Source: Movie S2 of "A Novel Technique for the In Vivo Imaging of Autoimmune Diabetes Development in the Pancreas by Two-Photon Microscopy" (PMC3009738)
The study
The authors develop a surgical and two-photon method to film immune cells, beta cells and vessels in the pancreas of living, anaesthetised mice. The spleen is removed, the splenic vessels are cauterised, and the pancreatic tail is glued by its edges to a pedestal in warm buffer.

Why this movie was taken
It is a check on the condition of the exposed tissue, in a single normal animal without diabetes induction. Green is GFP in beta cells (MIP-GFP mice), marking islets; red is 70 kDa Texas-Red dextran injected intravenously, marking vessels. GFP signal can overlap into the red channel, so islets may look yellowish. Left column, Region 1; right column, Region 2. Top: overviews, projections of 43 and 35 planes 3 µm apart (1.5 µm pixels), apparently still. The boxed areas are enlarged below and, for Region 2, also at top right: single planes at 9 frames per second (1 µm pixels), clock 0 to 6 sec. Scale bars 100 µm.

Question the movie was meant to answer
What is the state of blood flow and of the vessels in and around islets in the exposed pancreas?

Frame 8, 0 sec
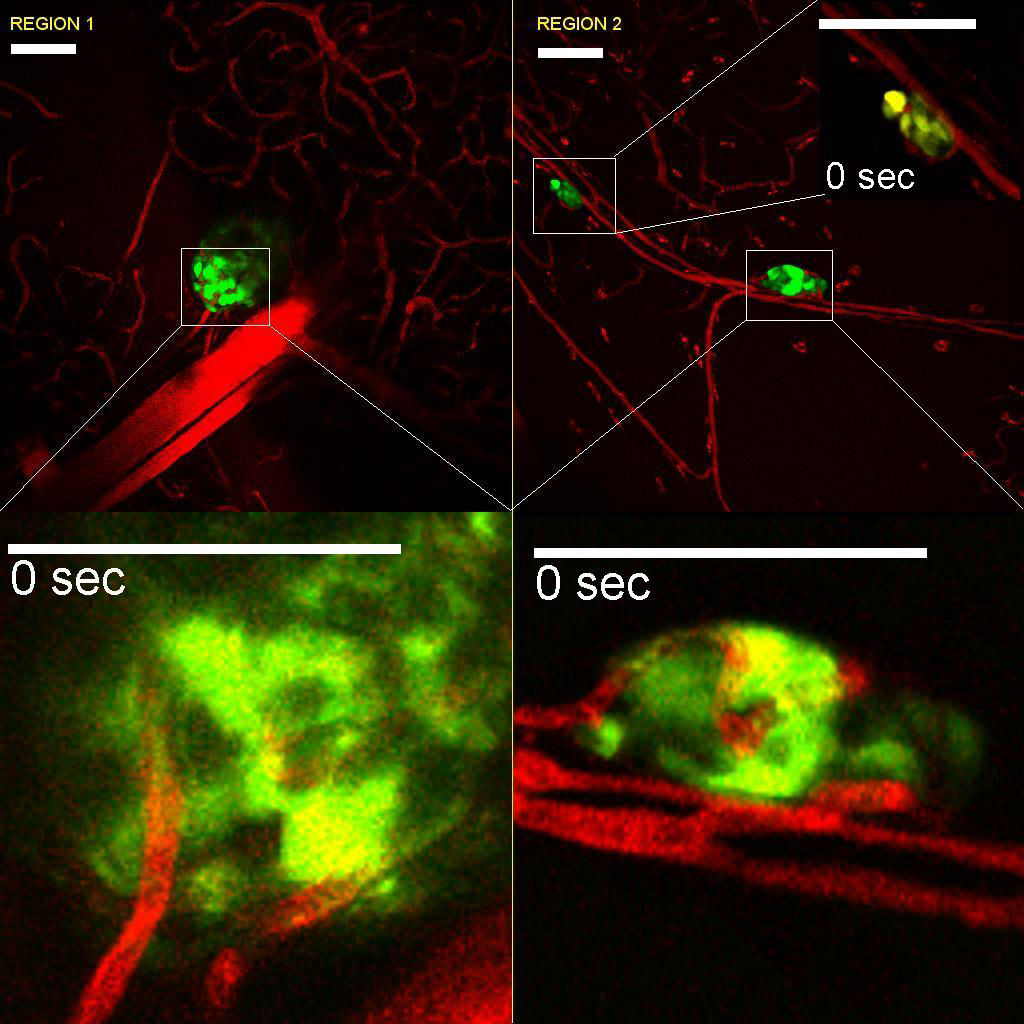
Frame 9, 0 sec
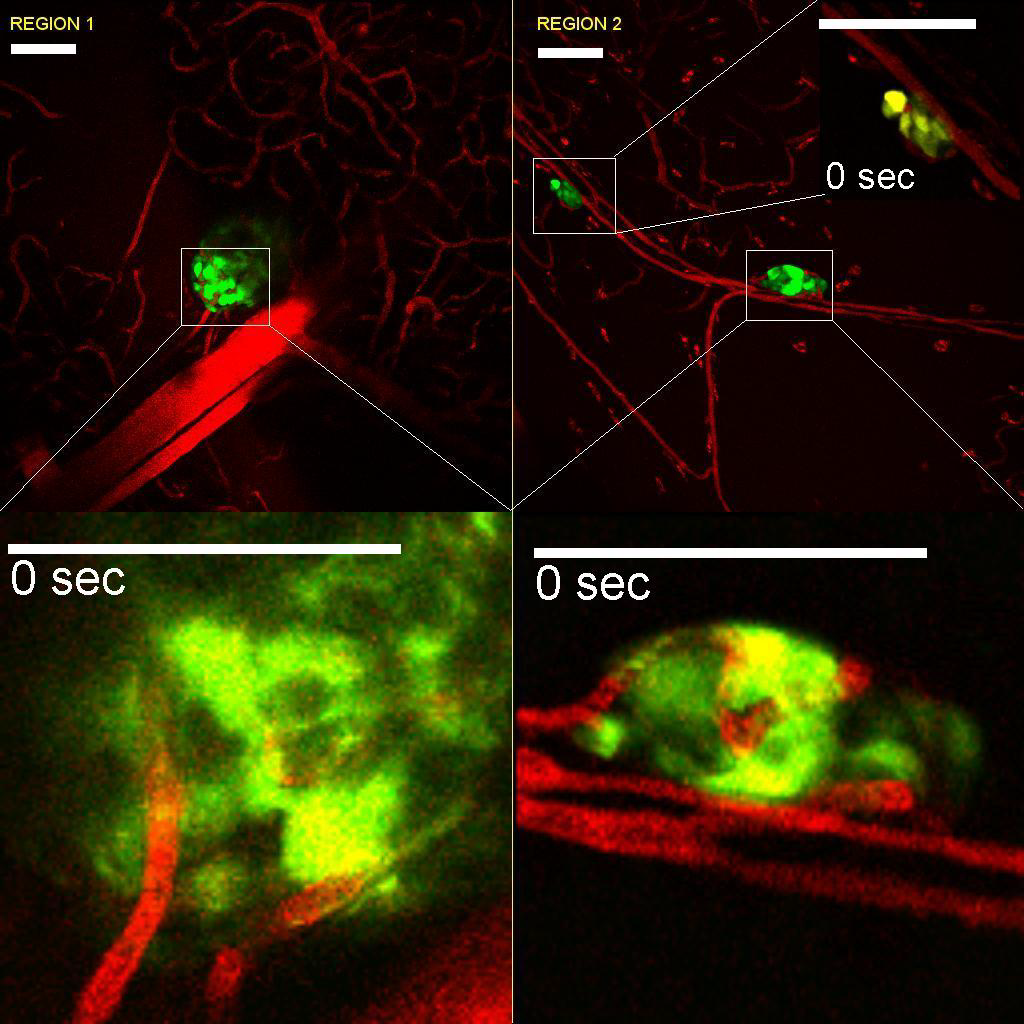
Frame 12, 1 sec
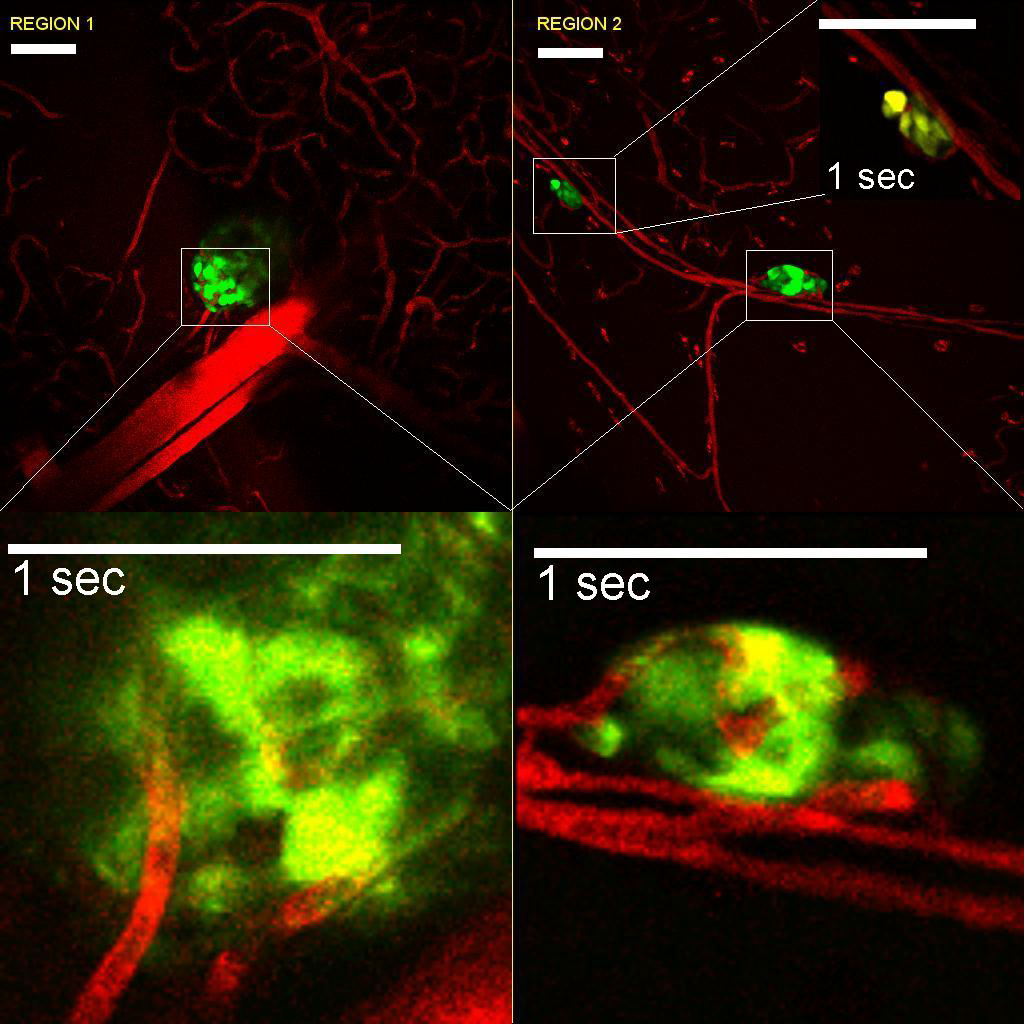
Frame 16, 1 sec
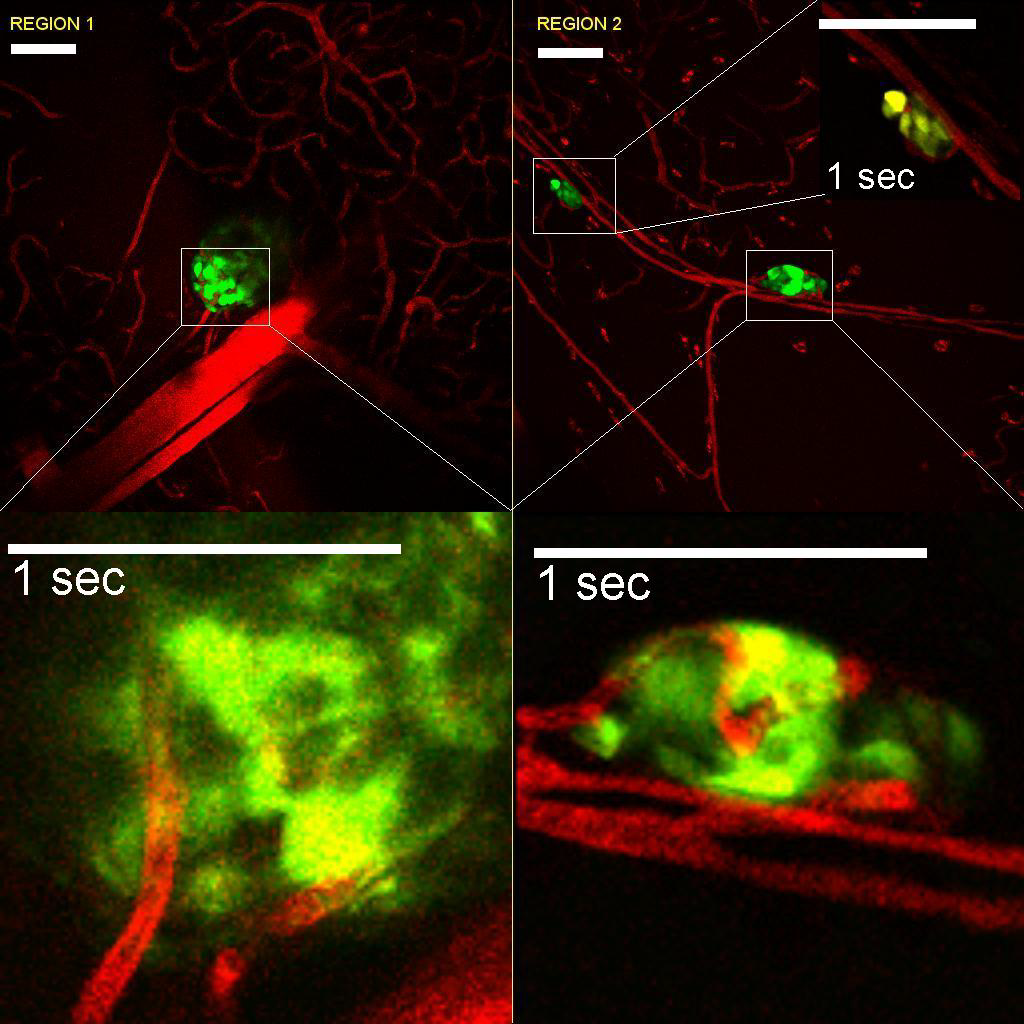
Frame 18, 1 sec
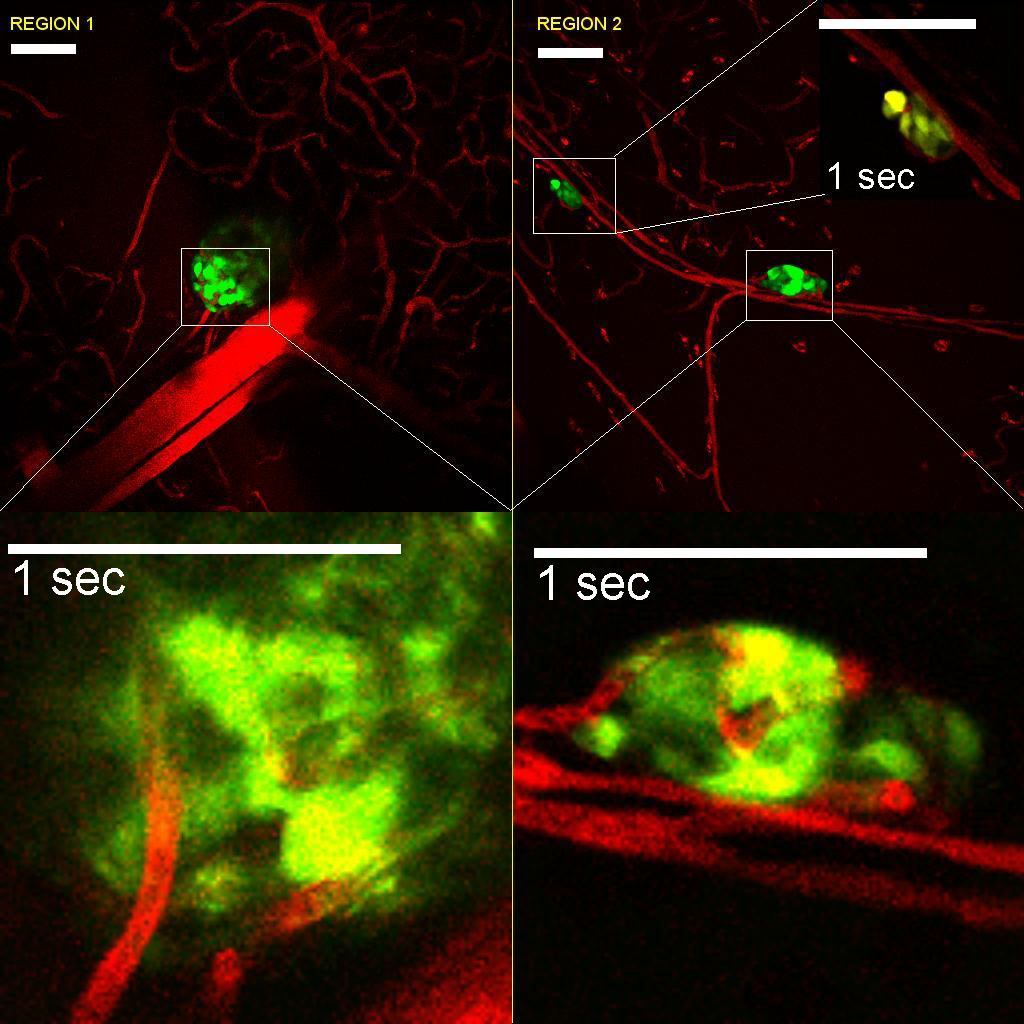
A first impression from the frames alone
One-image plasma fillings of the flank capillary may fall on a slow beat of about seven to eight frames. Seen in frames: the capillary turns smooth and brighter along its visible length for one image near frames 20, 41 and 49. Partial brightening occurs at frame 27, and frame 5 looks similar by eye. Inference: the gaps are close to multiples of seven to eight images, about 0.8 s at 9 images per second. Random red-cell sharing at a branch should not keep time. A beat would point to breathing-linked pressure, an undersampled heartbeat, periodic red-cell screening at an upstream branch, or a repeated small focal shift. My notes treated these fillings as unrelated gaps, so this could change how the main flow evidence is read. With so few events, chance alignment is quite possible.

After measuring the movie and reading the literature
Capillary's bright flashes are real; no beat found
One capillary beside a mouse islet turns bright along its whole visible length in three of 57 images, probably as plasma gaps between red cells pass, and the suggested regular beat disappears once one flash, dated an image late, and one ordinary image counted as a flash are corrected.

The claim of a rhythm comes out against: there are too few events, and they do not fit. What cannot be tested is stated first. Red cells are unlabelled, no ECG or breathing trace exists, the upstream branch is out of view, and the other movies are too slow. The cause is therefore inferred.

In capillaries, dextran marks plasma and red cells look dark, so a stretch without red cells should look bright. In the flank capillary of Region 1, 3 of 57 images show this along the whole visible 65 µm: frames 20, 40 and 49. They are the three brightest, and each lasts one image. Display clipping exaggerates their smoothness, but the pixels that never clip still rank these three frames highest, and random shifting of vessel segments never matched them in 3,000 runs. Frame 27 fills only the lower third.

The first reader's beat rests on two errors. The event placed at frame 41 is at 40; frame 41 is ordinary. Frame 5 is exactly average. The forecast frames 34 and 56 are not bright, and 13 is weak and partial. With the reader's times a 7-8 image beat looks unlikely to be chance (p=0.001); with measured times p is 0.13 or 0.38, and the whole trace shows no excess at that period. A strict beat of this size would have been found in over 90% of trials. A beat with half its events skipped and jittered would usually be missed (22-42% power), so only the strict beat is excluded.

Some measurements weaken the plasma reading. Gain-normalised texture did not fall. Islet sharpness is low at frame 40 and high at 20, and normalised vessel edges are softer in all three frames. A focus change could therefore contribute at frame 40. But sharpness changes sign between events, the lumen does not widen, and the islet and neighbouring vessels do not brighten together. Red-cell-poor plasma passing irregularly remains best, at about 80%. White cells holding back red cells are a minor possibility: dim images follow only 2 of 4 events.

Uneven sharing of red cells at branches is a known source of fluctuating capillary flow, and plasma-only branches have been modelled. The source paper states only that flow is maintained; in the passages read and all four figures, nothing reports gaps or rhythm. In Region 2, 4 of 83 tiles had isolated outliers at other frames, while the scan recovered the flank events. The statement covers one capillary in one mouse. It is an ordinary feature of flow, and treating the fillings as unrelated gaps remains reasonable.

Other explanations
1. A 7-8 image beat (breathing, aliased heartbeat, periodic screening): about 5%. For: the reader's uncorrected times (p=0.001); frames 20, 27 and 49 fall near one phase. Against: full event 40 does not; frames 5, 34 and 56 are null; corrected p=0.13-0.38. A strict beat is excluded with 92-96% power; a half-skipped, jittered beat is not (22-42% power). No ECG or breathing trace exists, so physiological cause cannot be tested.
2. Focus shift or local motion: about 8%. For: GFP sharpness z about -2 at frame 40; softer normalised edges in all three; lateral vessel centre -0.85 px at 49. Against: sharpness changes sign between events (2.1, -2.0, 0.0), registered shifts at most 0.3 px, islet and neighbouring vessels do not brighten, lumen not wider.
3. Plasma gap ahead of a white cell: about 5%. For: dim images 28 and 42. Against: after only 2 of 4 events; mean lag effect small.
4. Laser or display fluctuation: about 1%; other regions do not follow.
5. Noise: about 1%; 0 of 3,000 block shifts.

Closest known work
Nearest opened: PMC6750893 (passages): alternating sharing of red cells at branches makes capillary flow fluctuate, in brain networks in vivo and simulated. Same class of cause; brain, not islet. PMC4552763 (passages): simulated branch receiving only plasma; a model. PMC9259887 (passages): red-cell shadows in islet vessels in vivo at 150 frames/s, reporting velocity. PMC8142941 (passages): labelled red-cell tracking in MIP-GFP islets. PMC7758475 (passages): nerve red-cell velocity spectra with respiratory and cardiac bands. PMC8087980 (passages): continuous or impeded red-cell flow in muscle capillaries. PMC7306124 was unavailable. What is left as new is only this local example of three fillings beside an islet; no new principle.

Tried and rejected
Event-time and periodogram tests at 7-8 images, and wider searches (event times 4-20 images: p=0.74 for corrected four); autocorrelation (largest 0.22, at lag 20, the 20-to-40 gap itself). Shared brightening of neighbours: none at 20, 40, 49, though the ring is bright at 27 (z 3.0, one event). The dim top segment of the same vessel brightens at 20 and 49 (z 1.9, 2.2) but not 40 (-0.4). The vessel's sideways position shows a slow 21-image component (p=0.002) and Region 2 only slow drift (31-38 images), neither a usable breathing clock. My first wording that sharpness was unchanged was too strong and is withdrawn; Region 2 may have been recorded at another time, so its silence at 20, 40 and 49 is no control; the tile scan over all frames replaces it.

